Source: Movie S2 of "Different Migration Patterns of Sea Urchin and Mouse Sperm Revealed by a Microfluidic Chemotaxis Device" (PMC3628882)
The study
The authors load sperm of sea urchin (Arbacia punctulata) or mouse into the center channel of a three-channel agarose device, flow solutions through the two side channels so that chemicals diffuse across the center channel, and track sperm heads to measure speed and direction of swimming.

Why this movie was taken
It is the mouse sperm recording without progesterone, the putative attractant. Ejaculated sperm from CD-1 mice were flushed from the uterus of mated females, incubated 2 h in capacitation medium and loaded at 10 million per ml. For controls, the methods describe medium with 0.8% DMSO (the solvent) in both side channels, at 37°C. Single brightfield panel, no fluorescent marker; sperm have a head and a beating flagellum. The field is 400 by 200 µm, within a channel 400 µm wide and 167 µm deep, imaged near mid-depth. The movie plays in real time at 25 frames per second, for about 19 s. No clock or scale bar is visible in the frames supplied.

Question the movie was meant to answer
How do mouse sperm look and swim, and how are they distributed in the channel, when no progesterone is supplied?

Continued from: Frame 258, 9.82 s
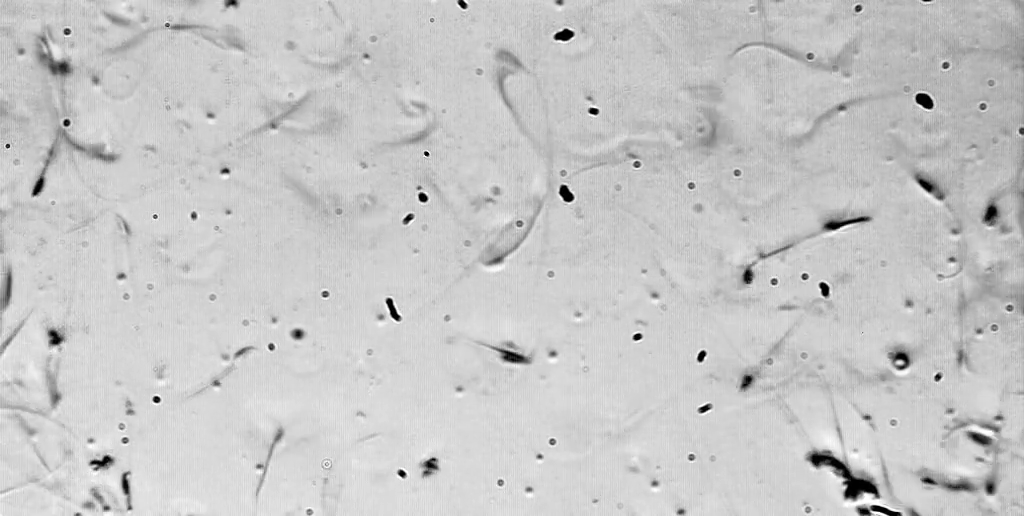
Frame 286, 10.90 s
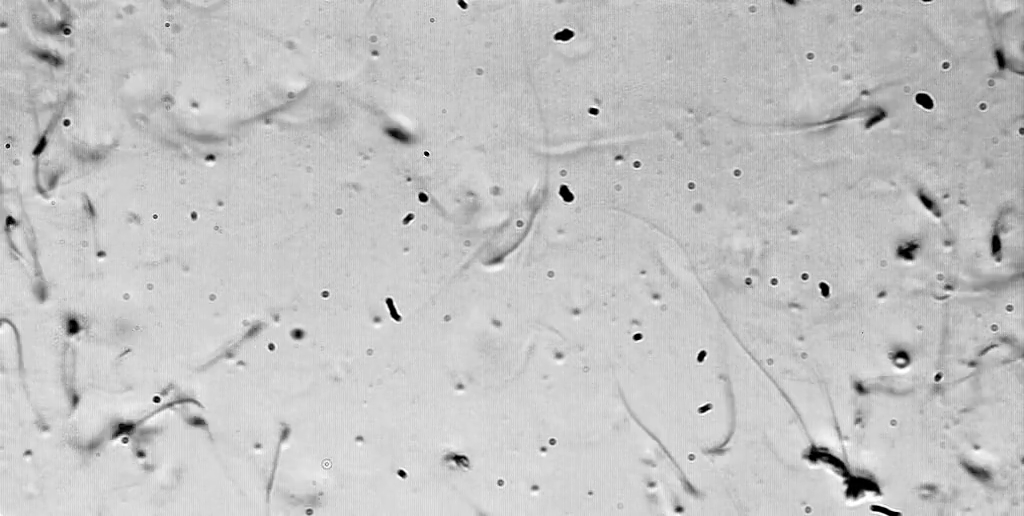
Free sperm progress when their flagella extend between bends, as the low mid-field cell that earlier curled without advancing now shows. Followed tentatively, it arches and folds until 10.36 s at about 50 µm/s. It then unfolds and, despite one more hook at 10.55 s, covers about 65 µm by 10.90 s, near 120 µm/s. Dynein-driven bends that run down the tail probably add thrust, while bends confined near the front mostly swing the head. By contrast, a cell near the quiescent sperm passes through arc, V, straight and arch shapes, yet makes only about 35 µm/s.

At the clump, one tail is now visible along about 120 µm, a whole flagellum, and keeps one shallow curve from 10.70 to 10.90 s. This favours tethering with little beating of its own.

Several sperm lie along both side edges. If these are the channel walls, ordinary wall accumulation could explain that crowding without any attractant.

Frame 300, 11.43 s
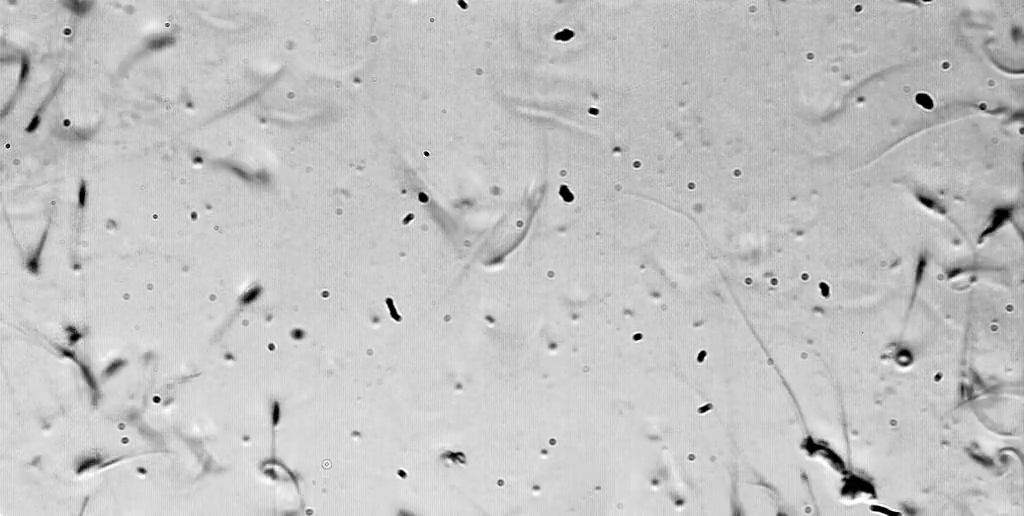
Beating sperm are now moving inert neighbours, which better explains motion without flagellar bending than any current. Low in the field, one of the two straight-tailed cells seen earlier shifts about 10 µm sideways between 11.09 and 11.24 s as a swimmer passes its tail, then stops. The other comes into sharper focus at 11.35 s, just as a swimmer curls against its tail, so it probably tilts or changes depth. The arc-tailed sperm stays equally sharp and rigid, arguing against a shift in focus.

Free sperm still combine hooking with progress. One, followed tentatively, bends repeatedly while crossing the round particle and nets about 55 µm in 0.53 s, near 100 µm/s, yet the particle hardly moves, perhaps because the two lie at different depths.

At the clump, the long tail's outer half shifts several micrometres while its base stays fixed. Weak beating or stirring by passing swimmers could cause this, so I cannot call that cell dead. Headings remain mixed without progesterone.

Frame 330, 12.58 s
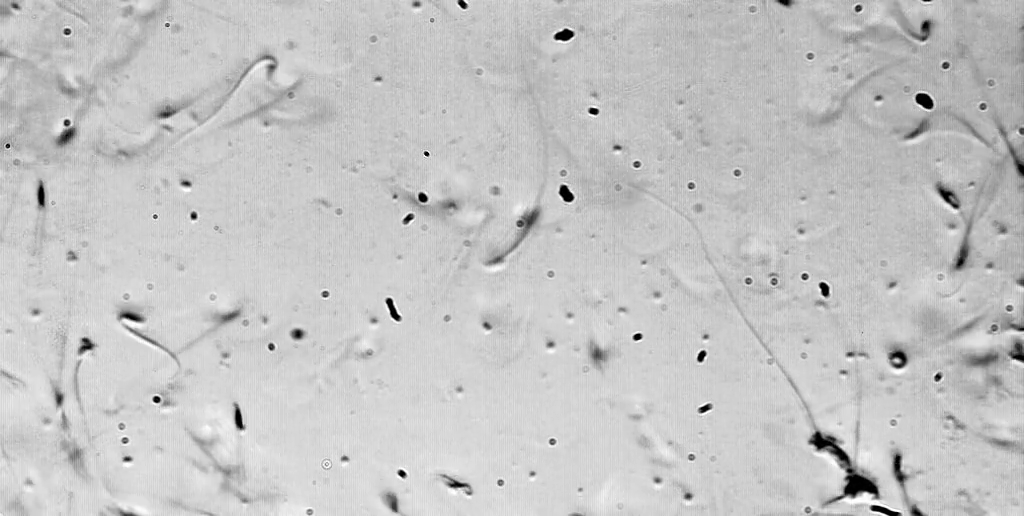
Unbending sperm near the tangle are jostled one at a time, which favours stirring by their neighbours over a shared current. Three of them end 8 to 14 µm nearer that edge, but by different routes. One, its tail fixed in a curve, is first carried about 17 µm the other way by 11.74 s while a swimmer beats across it, and then returns. A low straight-tailed one only wavers by a few micrometres until 12.23 s, then moves about 14 µm, largely sideways, within 0.35 s of a swimmer folding over its head. The third slides about 8 µm mostly tail-first, which swimming would not produce. A loose particle low in mid-field moves about 10 µm at right angles to them, and the arc-tailed sperm stays fixed.

At the clump, the second, shorter tail swings from one side to the other and then stands upright while its base holds. A swimmer passes at roughly 100 µm/s and curls against it by 12.00 s, so stirring is the likelier cause, though tethered beating is possible. The long tail beside it hardly changes.

Above the tangle, two swimmers cross at 12.39 s and together outline a U. By 12.58 s they are apart: one points back down toward the tangle, and the other, straight at the crossing, now carries a hook at its front and has advanced about 14 µm.

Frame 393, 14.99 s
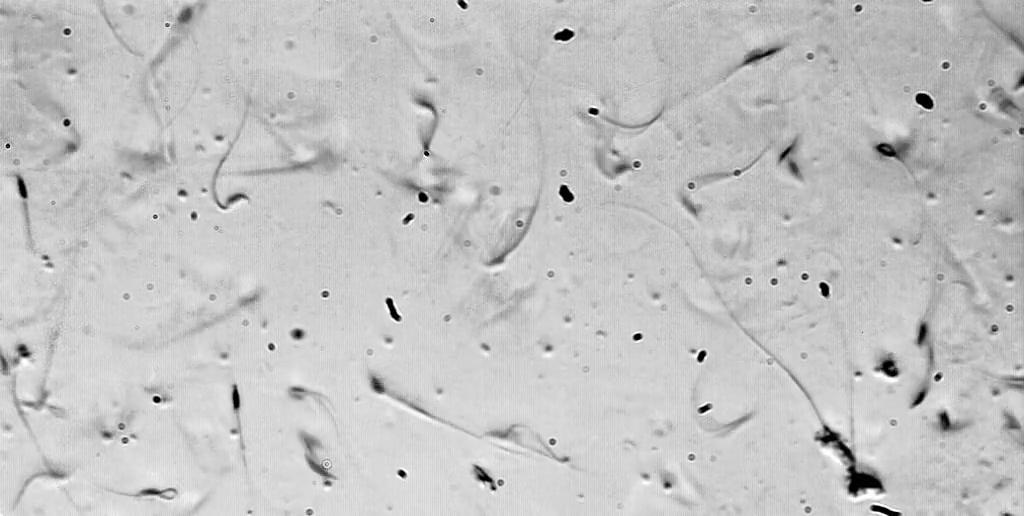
Free sperm can briefly swim in parallel without any supplied attractant. At 14.60 s three neighbours, two with nearly straight flagella and one hooked, all point away from the same long edge of the field. By 14.99 s that part of the field holds hooked and arched cells facing different ways. If the side edges are the walls, that shared heading runs along the channel, not toward either side channel, so chance is likelier than guidance. Low in the field, one sperm hooks, curls and re-extends several times between 14.18 and 14.57 s yet nets only about 10 µm, so repeated deep bends again mostly swing the head.

The straight-tailed sperm still do not move together. One at the tangle edge shifts about 10 µm toward it by 13.38 s, then wavers; another, matched tentatively, moves away from that edge and later returns. This again favours stirring by swimmers over steady flow.

The round particle moves about 7 µm and loses its ring by 14.99 s beside a bent swimmer, probably pushed to another depth. The arc-tailed sperm remains rigid.

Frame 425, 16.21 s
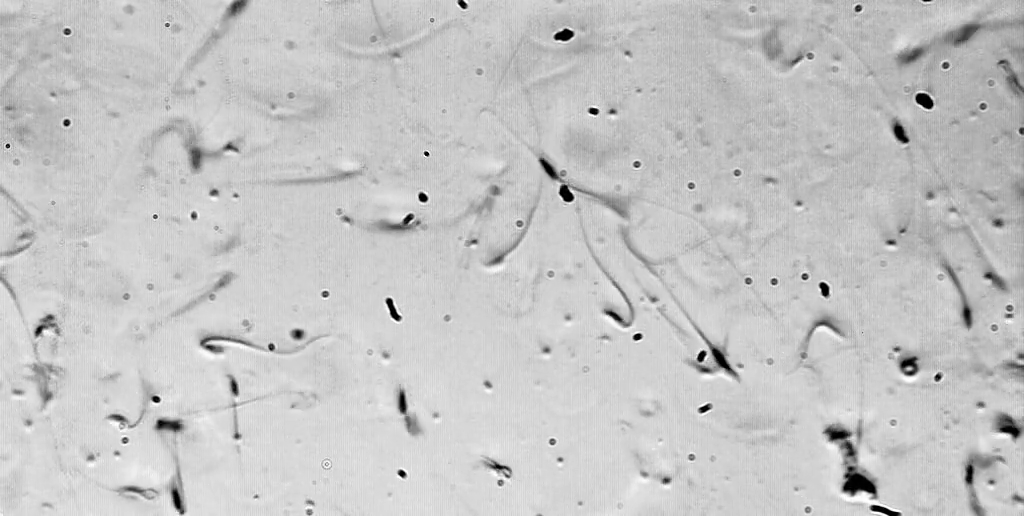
Swimmers keep colliding with the clump's long tail, and the attachment that looked stable now shifts. One tentatively followed sperm crosses the round particle and reaches that tail near its base by 15.41 s, at about 100 µm/s, and two more lie across it at 15.79 s. The tail keeps its shallow curve until 16.02 s, but by 16.21 s it has vanished near the clump, whose upper part has turned. Tethered beating or a push from the cells crossing it could have tilted it out of focus; detachment is possible but unproven from one frame. The round particle shifts about 7 µm and regains its ring.

In mid-field, several sperm briefly point toward the same long edge at 15.41 s, then diverge. One hooked cell's head moves only a few micrometres between 16.02 and 16.21 s, so a bend confined near the front probably yields little progress. The arc-tailed sperm remains rigid throughout. Headings elsewhere stay mixed, so this brief alignment still needs no attractant.

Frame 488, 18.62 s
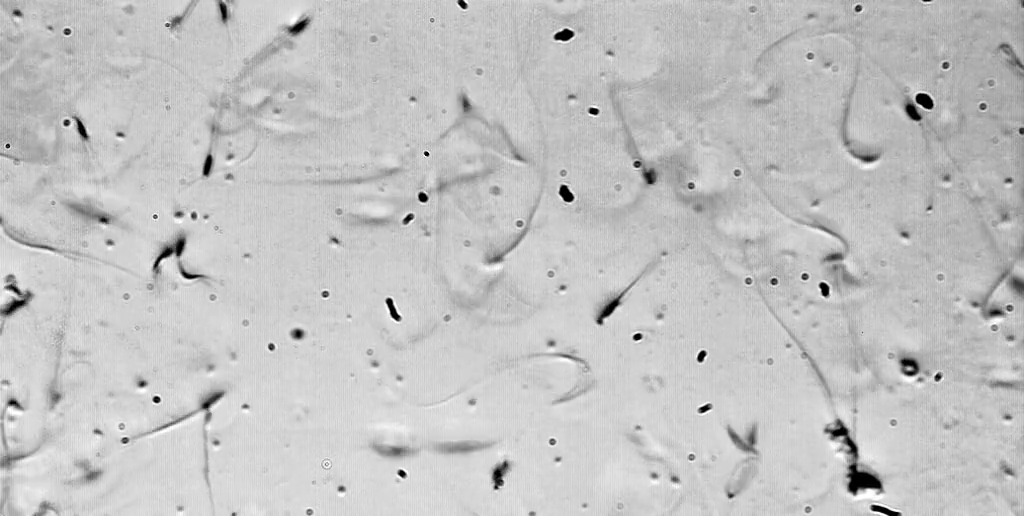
The attachment at the clump held: the long tail's lower part is visible again by 16.29 s, and it keeps its shallow curve from the same base through 18.62 s, so no detachment happened at 16.21 s. It probably tilted out of focus when pushed, then returned, as expected of a tethered flagellum with little beating of its own.

Inert-looking cells on the tangle's side are carried out and back, each on its own schedule. A low straight-tailed sperm holds still until about 17.3 s, shifts about 20 µm toward the tangle edge by 17.85 s, largely sideways and just after swimmers beat across it, then comes back roughly 7 µm. A straight-tailed cell higher up moves about 17 µm toward the same edge between 16.78 and 17.51 s, then returns about 10 µm by 18.1 s, mostly sideways, so weak swimming does not explain it. Local stirring by swimmers fits better than one steady current.

Swimmer after swimmer crosses the arc-tailed sperm's head, at 17.01 and 17.43 s and again from 17.85 to about 18.1 s, and it stays rigid. Free cells still hook, fold and extend with mixed headings: without progesterone, sperm bend vigorously but show no sustained common direction.

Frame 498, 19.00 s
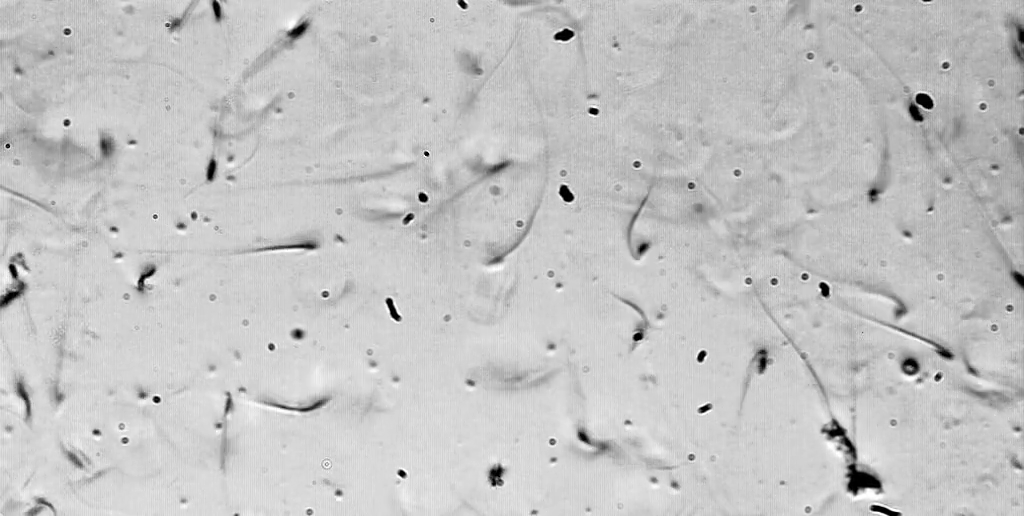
Free sperm again convert similar deep bending into very different amounts of progress. Next to the clump's long tail, one tentatively followed cell goes from straight to hooked to U-shaped by 18.73 s, then folds into a V by 18.89 s. It nets only about 15 µm in 0.38 s, probably because dynein-driven bends near the front mostly swing the head. By contrast, two sperm unhook, extend and head toward the round particle, covering about 35 and 50 µm, or roughly 90 and 125 µm/s if matched correctly. Their shared heading is brief and local, while cells elsewhere face other ways.

The low straight-tailed sperm shifts about 8 µm sideways, away from the tangle edge, as a swimmer beats across its head; a local push fits. The arc-tailed sperm and the clump's long tail keep their shapes.

Without progesterone, then, the movie ends as it began: vigorous and inert sperm mixed throughout the field, with no sustained common direction.

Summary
Each mouse sperm drives itself with a flagellum in which dynein probably slides microtubule doublets, forming bends that travel tailward and push or swing the head. Throughout the movie, free sperm hook, fold and re-extend, some within about a tenth of a second. Some bend to opposite sides (3.06-3.59 s, 4.93-5.20 s), while one hooks repeatedly to the same side (6.00-6.23 s). Progress depends on how the bending adds up: one cell curled and netted only about 6 µm by 9.71 s, while extending cells reached roughly 90-120 µm/s (9.82 s, 10.90 s). These are tentative tracks, with motion in depth hidden, and some single-frame folds were two sperm crossing (2.87 s, 12.39 s).

Not every cell swims. The arc-tailed sperm keeps its shape and place from 0.00 to 19.00 s despite repeated collisions (7.65-8.33 s, 17.01-18.1 s), probably because it is inert and adhered. Straight-tailed cells are carried sideways without bending, often as swimmers pass (4.09-4.78 s, 17.3-17.85 s). The clump's long tail nearly vanished at 16.21 s but was back within about 0.1 s, so its attachment held. Brief shared headings (14.60 s, 15.41 s) dispersed.

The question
Partly answered. Without progesterone, many sperm swim vigorously with deep bends, at roughly 35-125 µm/s over short tentative tracks, alongside inert or tethered cells (9.82, 10.90, 19.00 s). Headings stay mixed: for 45 automatically tracked heads moving faster than 30 µm/s, the mean heading across the channel was -0.01 ± 0.09 (1 would mean all toward one side). Sperm occupy the whole field and several depths but are not evenly spread: dark bodies, mostly heads with some debris, average about 11 and 13 per frame in the outer 40 µm at the two sides against about 7 in each 40 µm strip between. This crowding is on both sides, although the edges are not confirmed as walls. One field for 19 s with few long tracks cannot exclude a weak bias, and this control alone says nothing about attraction.

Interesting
1. Many sperm bend deeply without added progesterone, which suggests hyperactivation triggered by capacitation alone; mouse CatSper, unlike human, is reported not to respond to progesterone (PMC7381341). I am fairly sure of the bending, less so of hyperactivation, because asymmetry was seen over only a couple of beats in one cell. High-speed waveform tracking of uncapacitated, capacitated and CatSper-null sperm would test it.

2. Swimmers stir their surroundings, so displacement alone would misclassify some dead cells as motile. Objects that kept their shape for 0.2 s, including particles and unbending cells, moved at about 12-16 µm/s (root mean square), yet their average drift was only about 1 µm/s, and those more than about 50 µm apart moved in nearly unrelated directions. That argues against bulk flow; I am fairly sure of stirring but cannot separate contact from fluid motion. Viability dye, tracer beads and varied sperm density would.

3. Sperm and their beating concentrate at both side edges, including the tangle. Sperm are known to accumulate at channel walls (PMC4876399, bull sperm), which together with adhesion could produce this without an attractant and mimic chemotaxis if only one wall were counted. I am moderately confident of the crowding, less so of its cause. Mapping density across the full channel, with motile and immobilised sperm and coated or uncoated walls, would test it.

